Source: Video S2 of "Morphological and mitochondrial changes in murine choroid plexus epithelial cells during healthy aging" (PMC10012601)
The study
The authors compare the epithelial cells of the choroid plexus, the tissue inside the brain ventricles that makes cerebrospinal fluid, in healthy C57BL/6 mice from young adulthood to 2 years. They examine cell structure, tight junctions and mitochondria by electron microscopy, immunostaining and live two-photon imaging.

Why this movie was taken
It is the aged example for the mitochondrial motility analysis; Video S1 is the young adult counterpart. A whole choroid plexus explant from an aged mouse (22–24 months in the methods) was incubated with MitoTracker Red CMXRos, which labels mitochondria (shown in grey), and imaged live by two-photon microscopy. No drug treatment is described for this experiment. Single panel. The methods give z-stacks (0.3 µm steps, 10.2 µm depth) recorded for about 400 s; whether this movie shows one plane or a projection is not stated. The printed clock runs from 0 to 382.2 s over 22 frames, about 18 s apart. Scale bar 5 µm.

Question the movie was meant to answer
How, if at all, do mitochondria move within epithelial cells of an aged choroid plexus over several minutes?

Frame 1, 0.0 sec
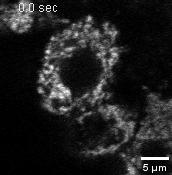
The choroid plexus epithelium secretes cerebrospinal fluid by pumping ions, chiefly through the apical Na⁺/K⁺-ATPase, with water following. That work consumes much ATP, so these cells are packed with mitochondria. In other cells, motors carry mitochondria along microtubules, tethers hold them in place, and fusion and fission reshape them. This movie asks how much of that movement appears over about six minutes in aged tissue.

At the start, the best-resolved epithelial cell has mitochondria filling the cytoplasm around a smooth, unlabelled space about 7–8 µm across, almost certainly the nucleus. Most appear as short, grain-like profiles, though a few thread-like ones lie beside the nucleus; in a dense population, a grain could be a short mitochondrion or a longer one cut across. The mitochondria crowd most brightly at one side of the nucleus, bordering a smaller unlabelled pocket about 2–3 µm wide, possibly a vacuole or lipid droplet. A neighbouring cell carries a thinner mitochondrial rim around its own dark interior.

MitoTracker enters mitochondria according to membrane potential and then largely binds there, so the labelling suggests they were polarized when loaded. Brightness differences between cells may also reflect dye access or depth. One frame cannot reveal motility; this is the reference arrangement.

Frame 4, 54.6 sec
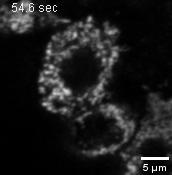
The mitochondria hold their overall arrangement over this first minute while shifting locally. Those along the cell's outer edge stay almost in place, including a bright grain beside the nuclear strands, and the neighbour's mitochondrial rim keeps its course. Closer to the nucleus, the arrangement is looser: the two strands change alignment, and the dense cluster beside the small unlabelled pocket thins, leaving a bright spot at the nuclear edge. The pocket persists, but its border on the nuclear side becomes patchier.

These shifts, mostly about a micrometre or less, suggest jostling within a crowded, probably tethered population. In other cells, motor-driven mitochondria can cross several micrometres in 18 seconds; no such run is evident here, although a fast run among look-alike grains could be missed. Small focus changes could also make profiles appear or fade, and the first frame is grainier than the rest, so the apparent separation of grains is not evidence of fission.

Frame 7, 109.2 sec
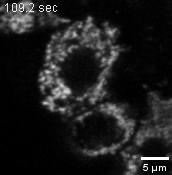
The mitochondria keep remodelling locally while the population stays where it was. The clearest change is beside the nucleus, where the long strand reaching in from the cell edge loses its continuous outline within about 18 seconds. By 91 seconds a ring of profiles roughly 1.5 µm across lies there, and now a short hook hugs the nuclear edge with separate grains behind it. On the opposite flank, a similar small ring becomes distinct and then gives way to a straighter strand.

Mitochondria bending, sliding past one another or tilting through the imaged depth could all produce this. Fission is possible, but no single organelle can be followed through a break. The rings might be curled mitochondria or several packed around a small unlabelled vesicle.

In contrast, the bright cluster at the nuclear edge, the unlabelled pocket and the neighbour's rim persist. Their stability argues against whole-tissue drift and fits mitochondria probably confined by crowding or tethers, with no clear long-range run.

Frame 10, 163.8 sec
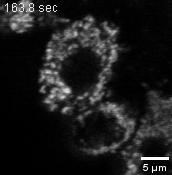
The mitochondria around the small unlabelled pocket rearrange, and the pocket loses its closed outline while its interior stays as dark as before. It is still ringed at 127 seconds, but by 146 seconds the mitochondria walling it off at the cell margin have parted and the remaining grains bunch into separate groups. By 164 seconds a bright, curved profile sits alone at the margin below. The wall has changed more than the space itself, so the pocket could still be a vacuole or droplet that mitochondria no longer surround, or simply a gap in their packing.

The adjacent cell with finer-textured label has by now slid about 0.4 µm from its starting position, while the main cell and its nearest neighbour have moved only 0.1–0.2 µm. This small, uneven tissue movement could tilt or refocus some mitochondria.

Along the opposite flank, the straight strand gives way to a beaded row. This frame looks crisper and grainier, so the beading is not good evidence of fission.

The bright spot at the nuclear edge and the short hook stay put throughout, so mitochondria still appear to rearrange over about a micrometre around steadier neighbours, with no evident long run.

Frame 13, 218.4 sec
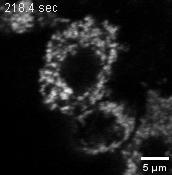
The mitochondria keep trading places locally, and spaces already present between them widen. The cleft behind the short hook has lain there since the start, roughly 2.5 µm long and 1 µm wide; by 200 seconds it lengthens toward the outer edge, and the cytoplasm there remains sparse at 218. Meanwhile the hook flattens into a straighter strand that joins the grains beside it, and a faint profile appears on its nuclear side. On the flank with the bright cluster, mitochondria that formed one block divide: by 200 seconds a bar of grains stands apart from the bright spot, and the small gap toward the margin, also present earlier, has become darker and better defined. Neighbouring mitochondria probably shifted aside or out of the imaged depth, though vesicles or other unlabelled organelles could have moved in.

On the opposite flank, the row loosens into a loop by 200 seconds, then looks beaded again, probably from bending or tilting rather than fission.

The bright cluster and outer-edge grains stay in place to within about 0.2 µm, but the neighbour has begun to move as a whole, about 0.3 µm toward this cell since the start. Some apparent change may therefore come from tissue movement. Nothing visibly travels across the cell, which still favours confined motion over long-range transport.

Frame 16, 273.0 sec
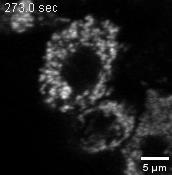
The mitochondria keep reshuffling within their own neighbourhoods. Beside the nucleus, the strand that had joined the grains behind it pulls back to a short arch by 237 seconds, and by 273 it appears as two grains. That could be fission, but bending or tilting out of the imaged depth would look the same. Along the crowded flank near the bright cluster, grains give way to short parallel profiles pointing toward the nucleus, probably by reorienting or overlapping differently rather than fusing.

The bright cluster stays at the nuclear edge, but its brightest part shifts from lobe to lobe and it ends more rounded, so several mitochondria are probably jostling inside it. The gap between it and the margin narrows but survives, and the dark pocket below lies open toward the margin, with few mitochondria along its outer side.

The neighbour continues to move as a whole, now about 0.6 µm toward this cell since the start, and faint mitochondria extend into its formerly dark interior. The two changes come together, so a different level of that cell is probably being exposed as the tissue shifts; inward movement of mitochondria is less likely but not excluded. Still no mitochondrion visibly crosses a cell, although 18-second sampling cannot exclude brief runs.

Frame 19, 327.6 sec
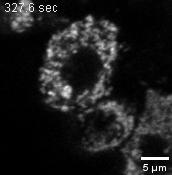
The mitochondria close the margin of the small pocket again. At 291 seconds a thin, curved profile runs along the cell edge below it, so the pocket, which had lain open toward the margin since 146 seconds, is walled off once more and remains largely so at 327. A mitochondrion may have slid or bent along the margin, or tilted into the imaged depth. The space itself has stayed dark throughout, so the mitochondria around it seem to have rearranged more than it has.

Behind the nuclear-edge grains, the cytoplasm that thinned at 200 seconds stays sparse through 327, while two grains at the adjoining outer edge brighten and merge into one spot by 309. No transfer from one place to the other can be traced. The two grains I raised as possible fission look like one short profile again at 291 seconds, then a lobed clump, then a single grain, which favours bending or tilting over a lasting split. Across the nucleus, beyond the bright cluster, two grains align into a short strand by 309 seconds; reorientation could do this as readily as fusion.

The neighbour, now displaced about 0.75 µm toward this cell, shows still more faint mitochondria in its interior while its rim breaks up near the cleft, so a changing optical level remains likelier than inward transport. The bright cluster stays put, consistent with local confinement.

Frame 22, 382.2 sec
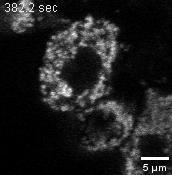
The mitochondria finish the recording still shuffling within their neighbourhoods. The clearest late change is at the nuclear edge near the former hook, where the labelled border advances about a micrometre into the dark nuclear profile between 346 and 382 seconds, while the opposite side of the nucleus keeps its place. Mitochondria may have slid over that flank of the nucleus, the nucleus may have changed shape, or the imaged level may cut it differently.

The zone behind the nuclear-edge grains stays sparse through 364 seconds and looks well filled at 382, although the last frame is grainier and may exaggerate the number of grains. The bright spot at the adjoining outer edge breaks into dimmer grains by 346 seconds, so it was a passing overlap or alignment rather than a lasting accumulation. The bright cluster loosens from a compact clump into a broader patch along the nuclear edge, and the pocket between it and the margin persists with a thinner wall.

The neighbour ends about 0.8 µm closer to its starting position's edge with this cell, and its interior profiles remain visible. Because a more distant cell has hardly moved, the tissue has deformed locally rather than drifted as a whole.

Over six minutes, this aged cell shows local, probably confined mitochondrial motion and no traceable long run. Whether age changes that motion requires comparison with the young counterpart.

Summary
Choroid plexus epithelial cells depend on dense mitochondria to supply ATP for the ion pumping that drives cerebrospinal fluid secretion. At 0 s, mitochondria pack the cytoplasm of the best-resolved cell around its probable nucleus, mostly as short profiles, with a few threads and a bright cluster at the nuclear edge. Over 382 s, this overall arrangement holds while neighbours rearrange over about a micrometre. Strands beside the nucleus lose their continuous outline by 109 s and pass through hook, strand and grain forms. Mitochondria walling a small unlabelled pocket part by 146 s and enclose it again at 291 s. A cleft behind the hook widens into a sparse zone at 200 s that looks filled only at 382 s, and the labelled border advances about a micrometre over one flank of the nucleus after 346 s. The bright cluster changes shape but stays in place. Crowding or tethers probably confine the population. Meanwhile the neighbouring cell moves as a whole, mainly after 146 s, about 0.8 µm toward this one, and faint profiles fill its interior, more likely through a changing optical level than transport.

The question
Mitochondria in this aged cell do move, but visibly only by local shifting, bending or reorienting, mostly over about a micrometre. The strands changing between 0 and 109 s, the block dividing at 182–200 s and the pocket wall parting at 146 s and re-forming at 291 s show this best; the bright cluster present from 0 to 382 s shows the confinement. I could trace no long run and no certain fission or fusion. The movie answers partly: sampling every 18 s among look-alike grains can miss brief runs, and the tissue deforms unevenly, by 0.2–0.4 µm in the main cell and up to 0.9 µm beside it, which can tilt or refocus mitochondria. In the young counterpart, Video S1, cells also keep their arrangement without an evident long run, and their fine mitochondrial pattern changes less over the same time: after about 164 s its correlation with itself is roughly 0.9–0.95, against 0.6–0.8 here. This pair therefore gives no sign that aged mitochondria are less mobile. It is one field per age, and the steadier tissue and less distinct grains in Video S1 could explain the difference, so it cannot establish an age effect.

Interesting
1. *A lasting bright cluster at the nuclear edge.* Mitochondria may be held near a microtubule-organizing site or the Golgi, or be more polarized there. I am confident it persists but unsure why. Co-labelling microtubules and Golgi, a reversible potential dye (TMRM) and a potential-independent mitochondrial marker would separate these.

2. *A mitochondria-poor pocket whose wall opens and closes.* The space stays dark from 0 to 382 s; its mitochondrial border is closed until 127 s, open at 146–164 s and again at 237–273 s, and closed at 291–327 s. A vacuole or lipid droplet with mitochondria shifting around it would fit, but so would a gap in packing. Confidence in the persistence is moderate, in the identity low; membrane and lipid dyes with fast z-stacks would tell.

3. *Neighbouring cells move while a distant one does not.* The neighbour and the finer-textured adjacent cell each shift 0.8–0.9 µm, whereas the far cell barely moves. The explant may be relaxing, contracting or being pressed locally; the cause is not visible. Tracking cell borders and stroma with a membrane label would separate tissue movement from mitochondrial movement.

